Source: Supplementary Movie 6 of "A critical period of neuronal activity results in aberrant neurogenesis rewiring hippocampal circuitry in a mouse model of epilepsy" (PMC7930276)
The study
The authors label adult-born granule cells of the mouse dentate gyrus with retroviruses, induce status epilepticus with pilocarpine (a temporal lobe epilepsy model), and study how activity in these young neurons relates to their development and to seizures.

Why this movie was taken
It belongs to the live calcium imaging of about 2-week-old granule cells in acute horizontal hippocampal slices from pilocarpine-treated mice. A retrovirus injected into the hippocampus makes cells that were dividing at the time, and their progeny, express GCaMP6f (green, brighter when intracellular calcium rises). Slices were recorded for 60 s at baseline and then with drugs added to the bath: TTX (blocks sodium action potentials) and bicuculline (blocks GABA-A receptors). This movie is most likely the bicuculline recording, but its caption does not say so. Single widefield view at room temperature, acquired at 2 frames per s; whether this file keeps every frame is not stated. Scale bar 30 µm.

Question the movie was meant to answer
What does the calcium signal of these young neurons do over time in this recording, probably with GABA-A receptors blocked?

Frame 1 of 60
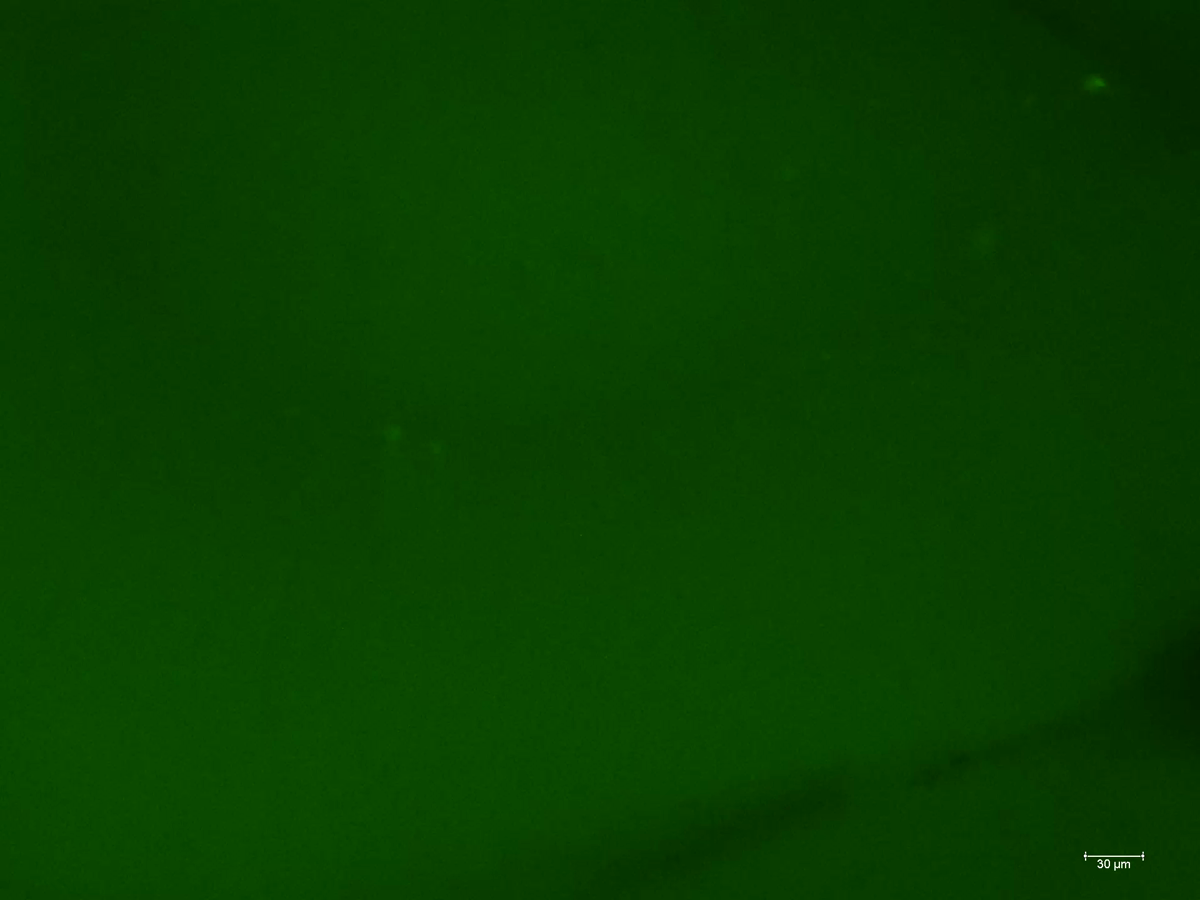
The cells under study are granule cells born about two weeks ago in the dentate gyrus of a mouse that has had pilocarpine-induced status epilepticus. Only progeny of cells dividing when the retrovirus arrived should carry GCaMP6f, so the labelled cells form a sparse set within an unlabelled network of mature granule cells, interneurons and mossy cells.

In other work, granule cells of this age have high input resistance, so small currents can depolarise them and open voltage-gated calcium channels. GABA is their earliest synaptic input and can depolarise them while internal chloride is still high; glutamatergic input arrives around this age. Blocking GABA-A receptors is therefore a real test: activity should fall if GABA is driving these cells, but rise if GABA is restraining them or the circuit that excites them.

At the start, the labelled cells appear mostly quiet. One compact cell or cell fragment near the tissue margin is clearly bright, two small spots are faint, and a soma-sized glow in the close-up barely exceeds the diffuse tissue haze. GCaMP6f is dim at resting calcium, so other labelled cells may be present but invisible. One frame cannot separate raised calcium from strong expression, autofluorescence or a dying cell; changes over time can.

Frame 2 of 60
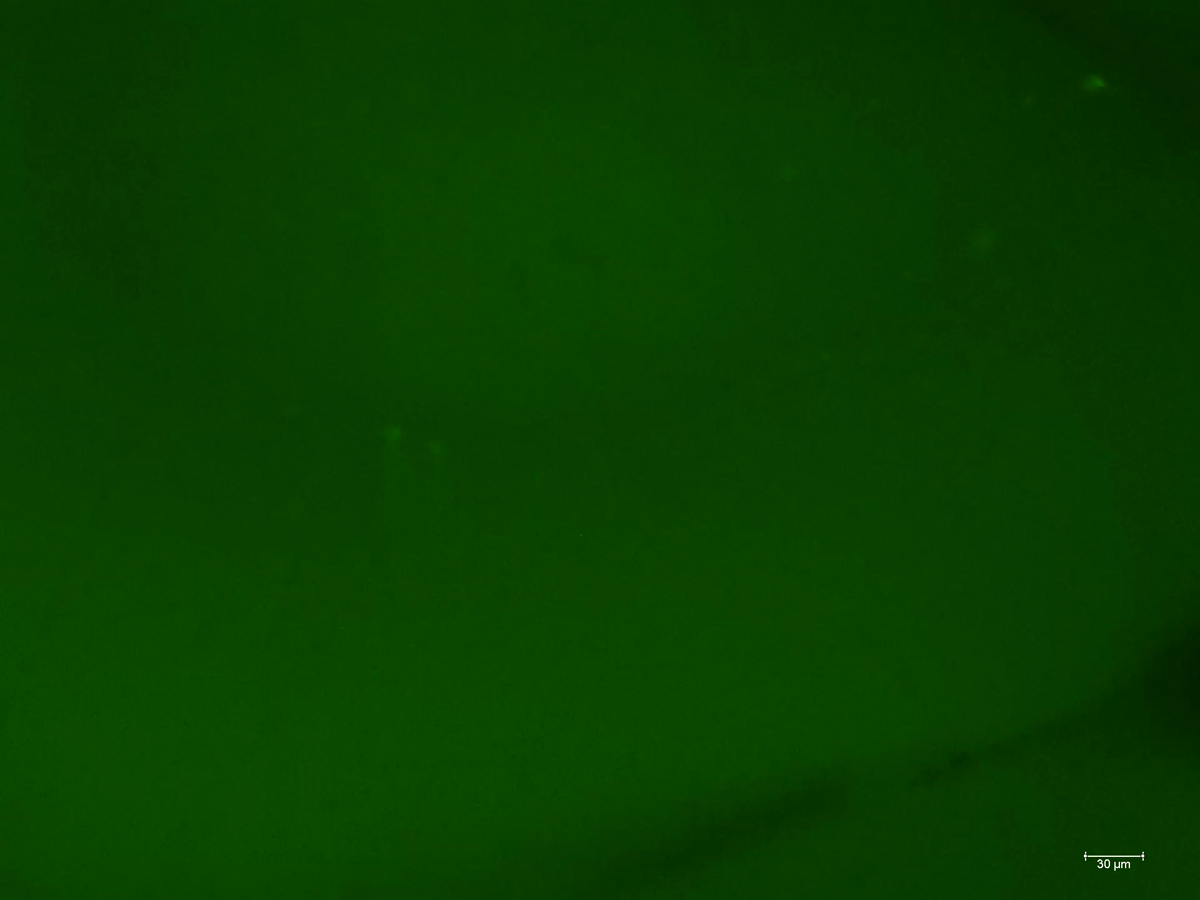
The bright cell near the tissue margin is already losing signal: its GCaMP6f fluorescence above the surrounding haze drops by nearly a fifth in this one interval. The paired cells and the dim soma-sized glow keep their level, and no new cell emerges, so the change belongs to this cell and not to the lamp or the whole focal plane.

A fall this quick is what calcium clearance would give if a spike burst or plateau ended just before the recording began: pumps and exchangers remove calcium and the indicator lets go of it over roughly a second, probably more slowly at room temperature. Bleaching of one cell or a local focus change could also lower the signal, and one interval cannot separate them.

If the file keeps every frame, about half a second has passed. If GABA-A receptors are indeed blocked, that has not produced a visible synchronous discharge here, but one interval is too short to rule out intermittent bursts.

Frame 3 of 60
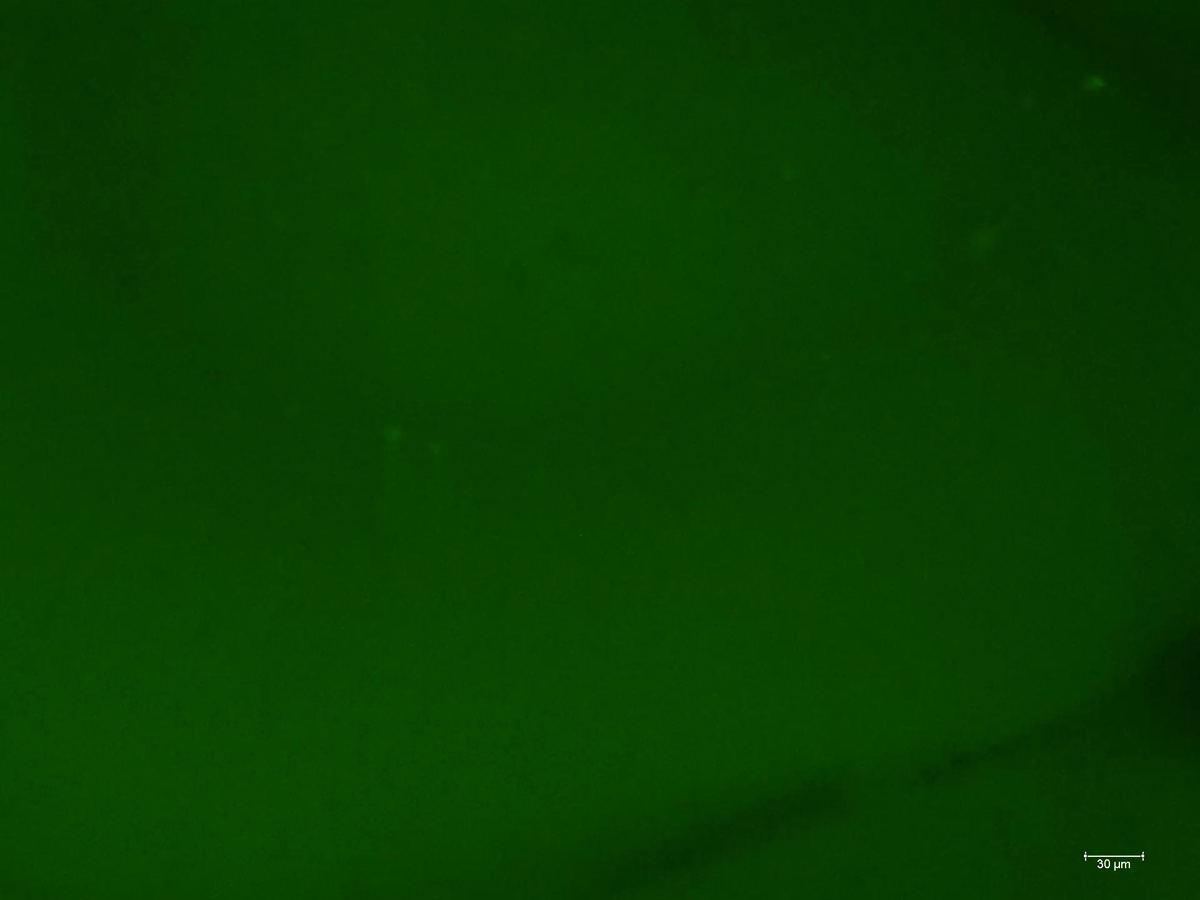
The cell near the tissue margin keeps dimming, and about a third of its starting signal is now gone. The fall goes the same way and by a similar amount as in the previous interval, so it is a real decline and not flicker. Calcium being cleared after an event that began before the recording is the likeliest reading, though the trigger cannot be known.

The paired cells and the dim soma-sized glow persist at about the same level, and no additional cell lights up, so no other granule cell shows a calcium transient.

If every frame was kept, about one second has passed. The lack of a shared burst is compatible with bicuculline being present: in other disinhibited hippocampal slices, synchronous bursts are often separated by many seconds, and mature granule cells are hard to recruit. It would also fit young cells that have lost a depolarising GABA drive, or that receive little excitation yet.

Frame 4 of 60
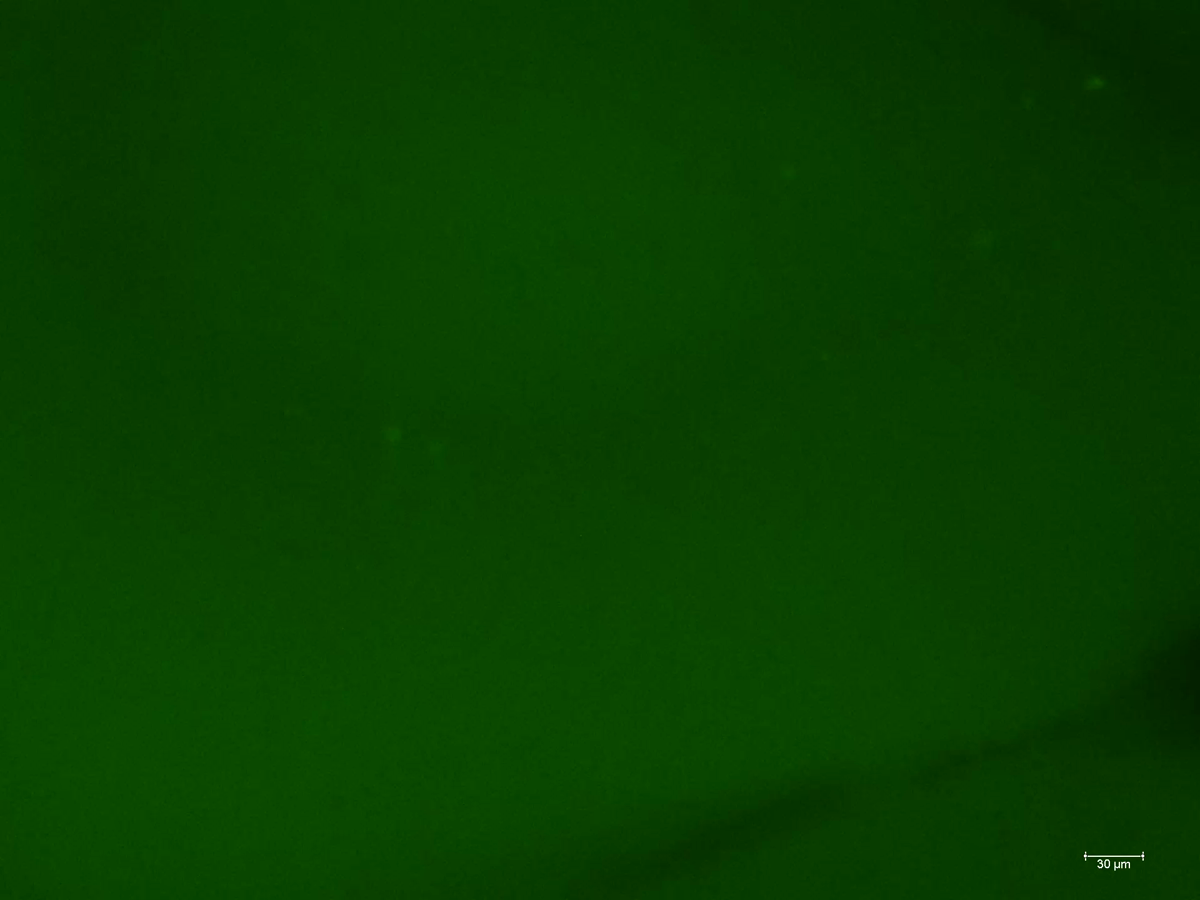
The cell near the tissue margin has now lost about half of its starting signal, and each step down is smaller than the last. A decline that slows as it proceeds is the shape expected when calcium falls back toward rest, so this cell was probably caught on the falling side of a transient or plateau. Bleaching of a fixed fluorophore could give a similar curve, but it should also affect the other cells, and they do not fade in step with it.

The smaller of the paired cells is unchanged, and the slight drop in its neighbour is within compression noise. No cell shows a new transient.

At the stated rate, about 1.5 s have now passed if every frame was kept. The steady cells are not necessarily electrically silent: isolated spikes or subthreshold depolarisations could be lost in the widefield haze at room temperature.

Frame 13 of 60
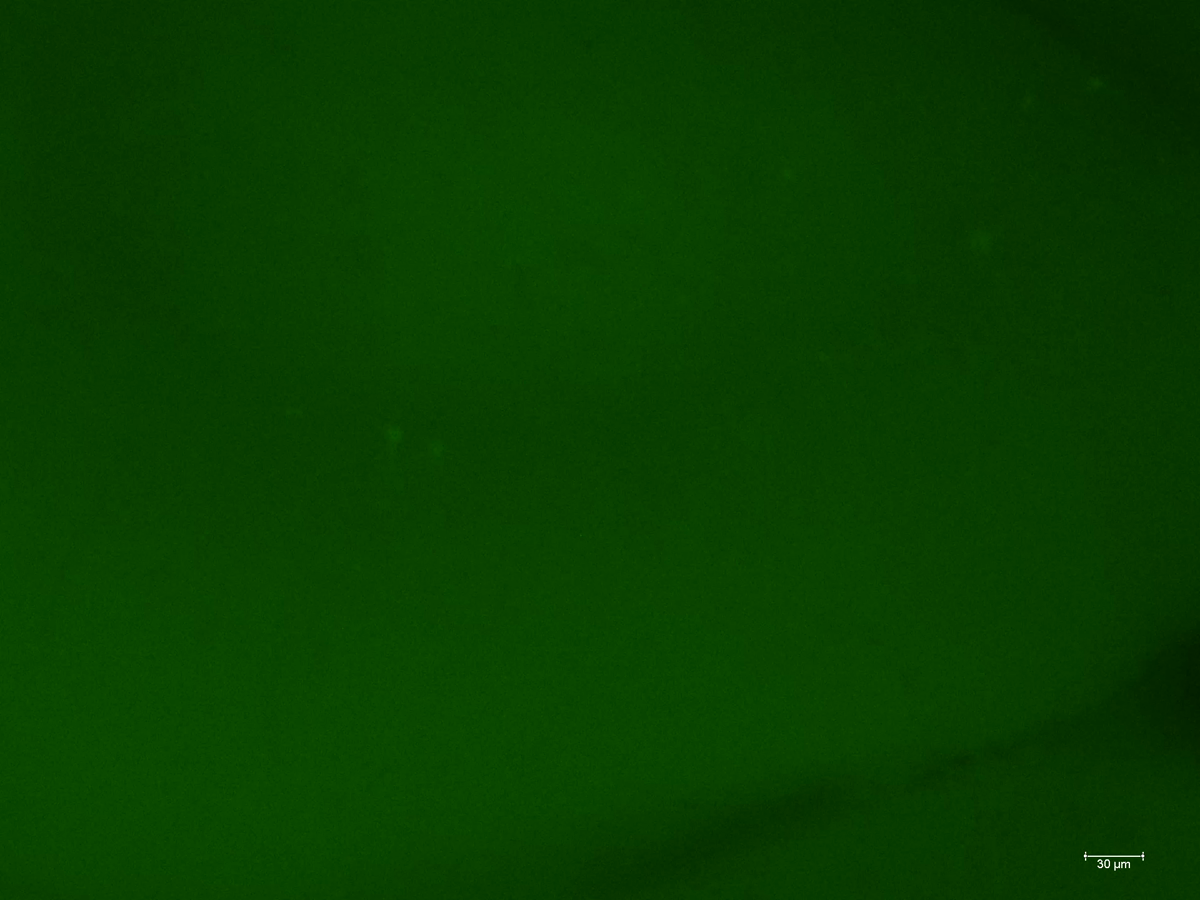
The cell near the tissue margin has finished most of its decline: its GCaMP6f signal levels off from about frame 10 at roughly a quarter of its starting value, so its calcium has probably returned close to rest. The fall from the first frame follows a smooth decay with a time constant of about 3.4 frames, or 1.7 s if every frame was kept. That would fit pumps and exchangers clearing calcium after a burst or plateau depolarisation that ended at or before the start of the recording.

The paired cells and the dim soma-sized glow nearly keep their brightness, and the haze around the dimming cell fades by only a few per cent. General bleaching or a field-wide focus shift would not do this, though a local focus change remains possible.

No other cell shares the decline or lights up, so activity here looks cell-specific, not a network-wide discharge released by GABA-A block.

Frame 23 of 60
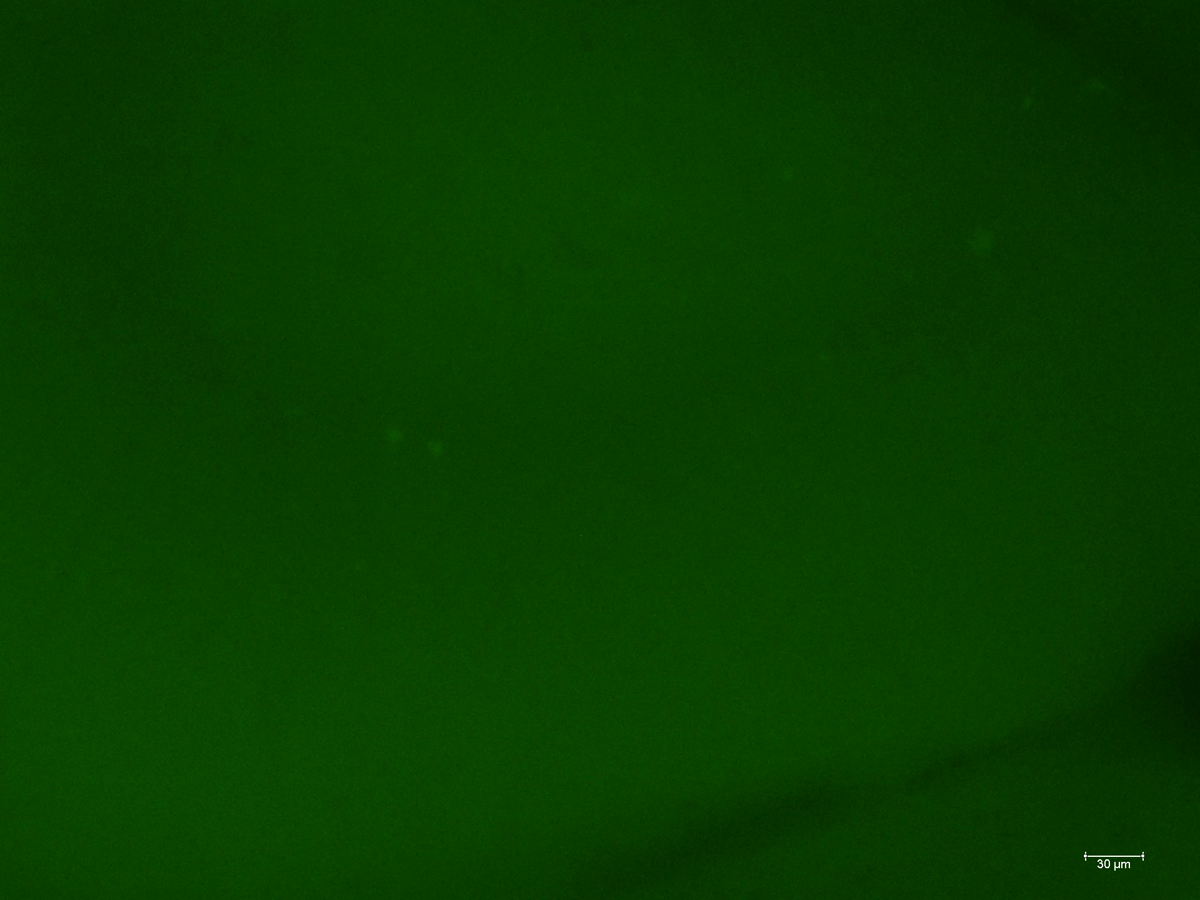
The smaller of the two paired granule cells fires two calcium transients in quick succession. Its signal above the haze jumps about fourfold within one frame at frame 15, falls to half by frame 17, and jumps again at frame 18 to nearly five times its resting level before it has recovered. By frame 23 it is only slightly above rest. Such abrupt rises suggest two bursts of spikes, or calcium spikes, opening voltage-gated calcium channels, the second adding to calcium left by the first.

The second decay has a time constant of about 2.5 frames, or 1.3 s if every frame was kept. GCaMP6f in other hippocampal slices at 28 °C decays over about 0.4 s after five spikes (PMC5138832), so a longer burst, slow clearance or the cooler bath probably prolongs it.

Its neighbour, about 20 µm away, stays steady at both onsets, and no other visible cell brightens. If GABA-A receptors are blocked, GABA through them cannot be the trigger, leaving glutamatergic input or intrinsic excitability.

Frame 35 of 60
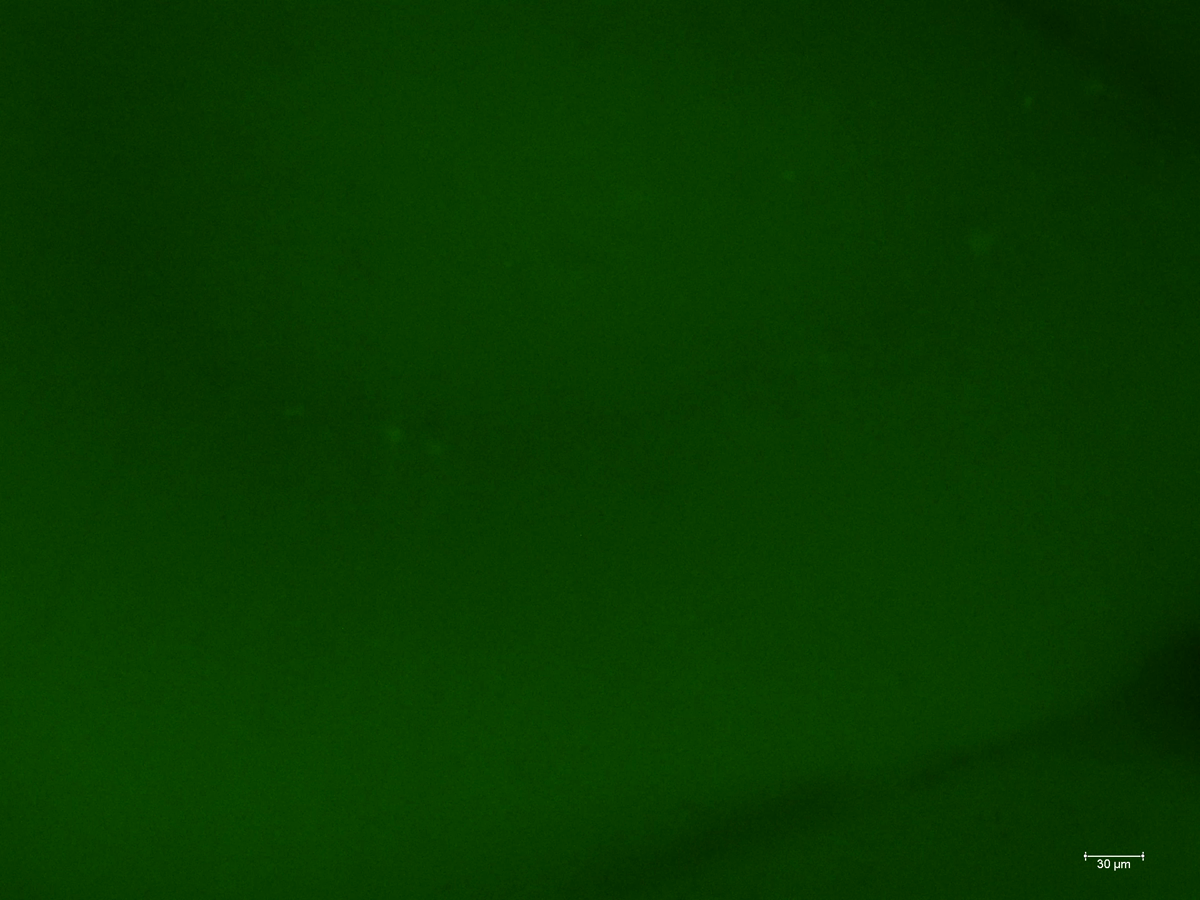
The smaller of the paired granule cells returns to its resting level by about frame 26, roughly 4 s after its second transient began if every frame was kept, so the calcium from that pair of events has probably been extruded and buffered. It is again fainter than its steady neighbour, and its later variation is no larger than flicker. Full recovery supports brief, reversible events and argues against lasting calcium overload or a dying cell.

The cell near the tissue margin stays dim, the soma-sized glow holds roughly its level, and no visible cell starts a new transient in this interval. The tissue haze has faded by about 4 per cent, more likely from bleaching of background fluorescence than from a calcium change.

About 17 s have passed with no visible shared discharge. If GABA-A receptors are blocked, disinhibition has so far not visibly recruited these young cells together. Weak glutamatergic drive to them could explain this, as could a slice network that bursts only rarely.

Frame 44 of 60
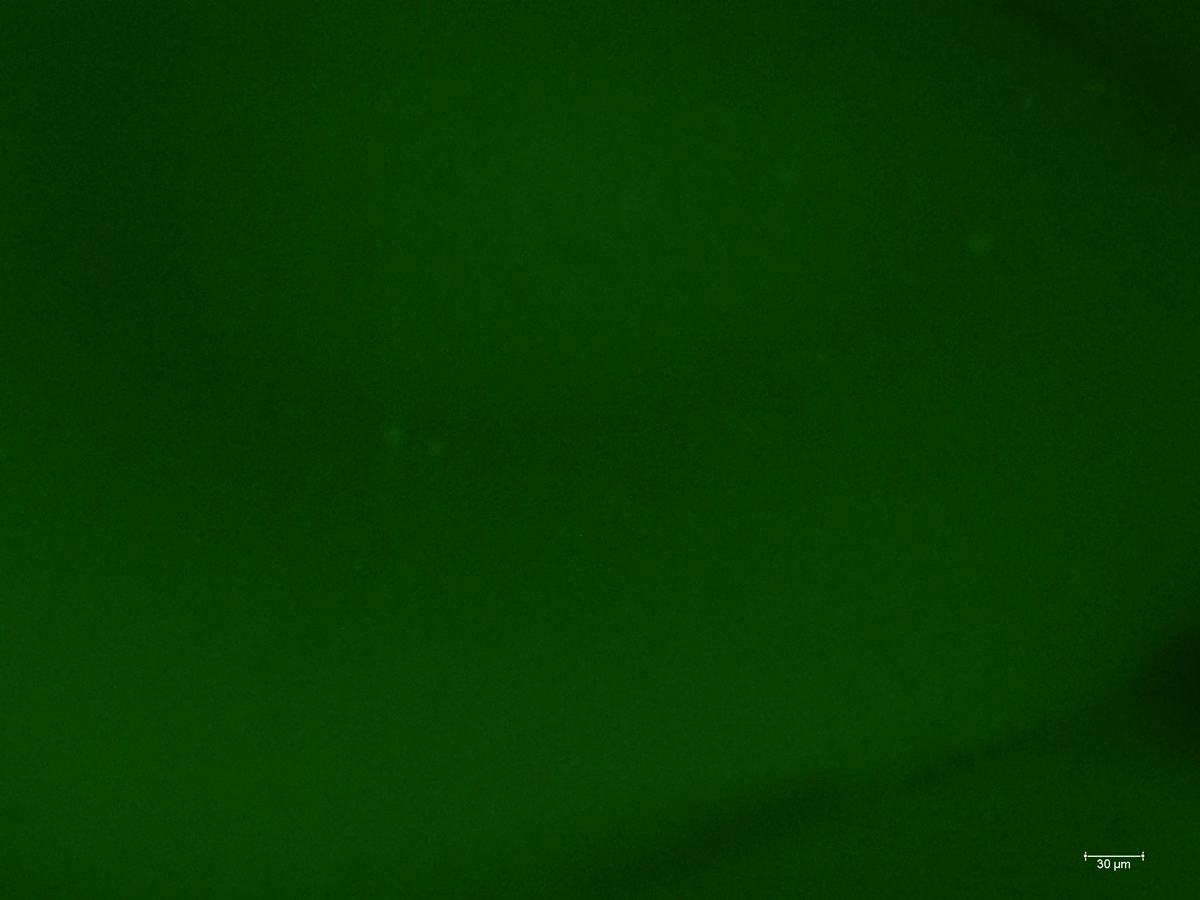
The labelled granule cells show no new transient, and the population looks close to resting calcium. The paired cells keep their faint signals, so the smaller one has not visibly fired again since it recovered. The soma closer to the tissue margin varies only within its usual flicker, so no calcium rise can be claimed for it.

The largest change is a further slow fading of the haze where no cell bodies are resolved, more likely bleaching than a fall in calcium.

About 21.5 s have passed if every frame was kept, and no frame so far shows a shared discharge among the visible cells. If GABA-A receptors are blocked, removing that inhibition is not enough to keep them active. Weak excitatory drive onto these cells is one possible reason, and loss of a depolarising GABA input is another; the movie does not separate them. Small or out-of-focus events could still be hidden in the haze.

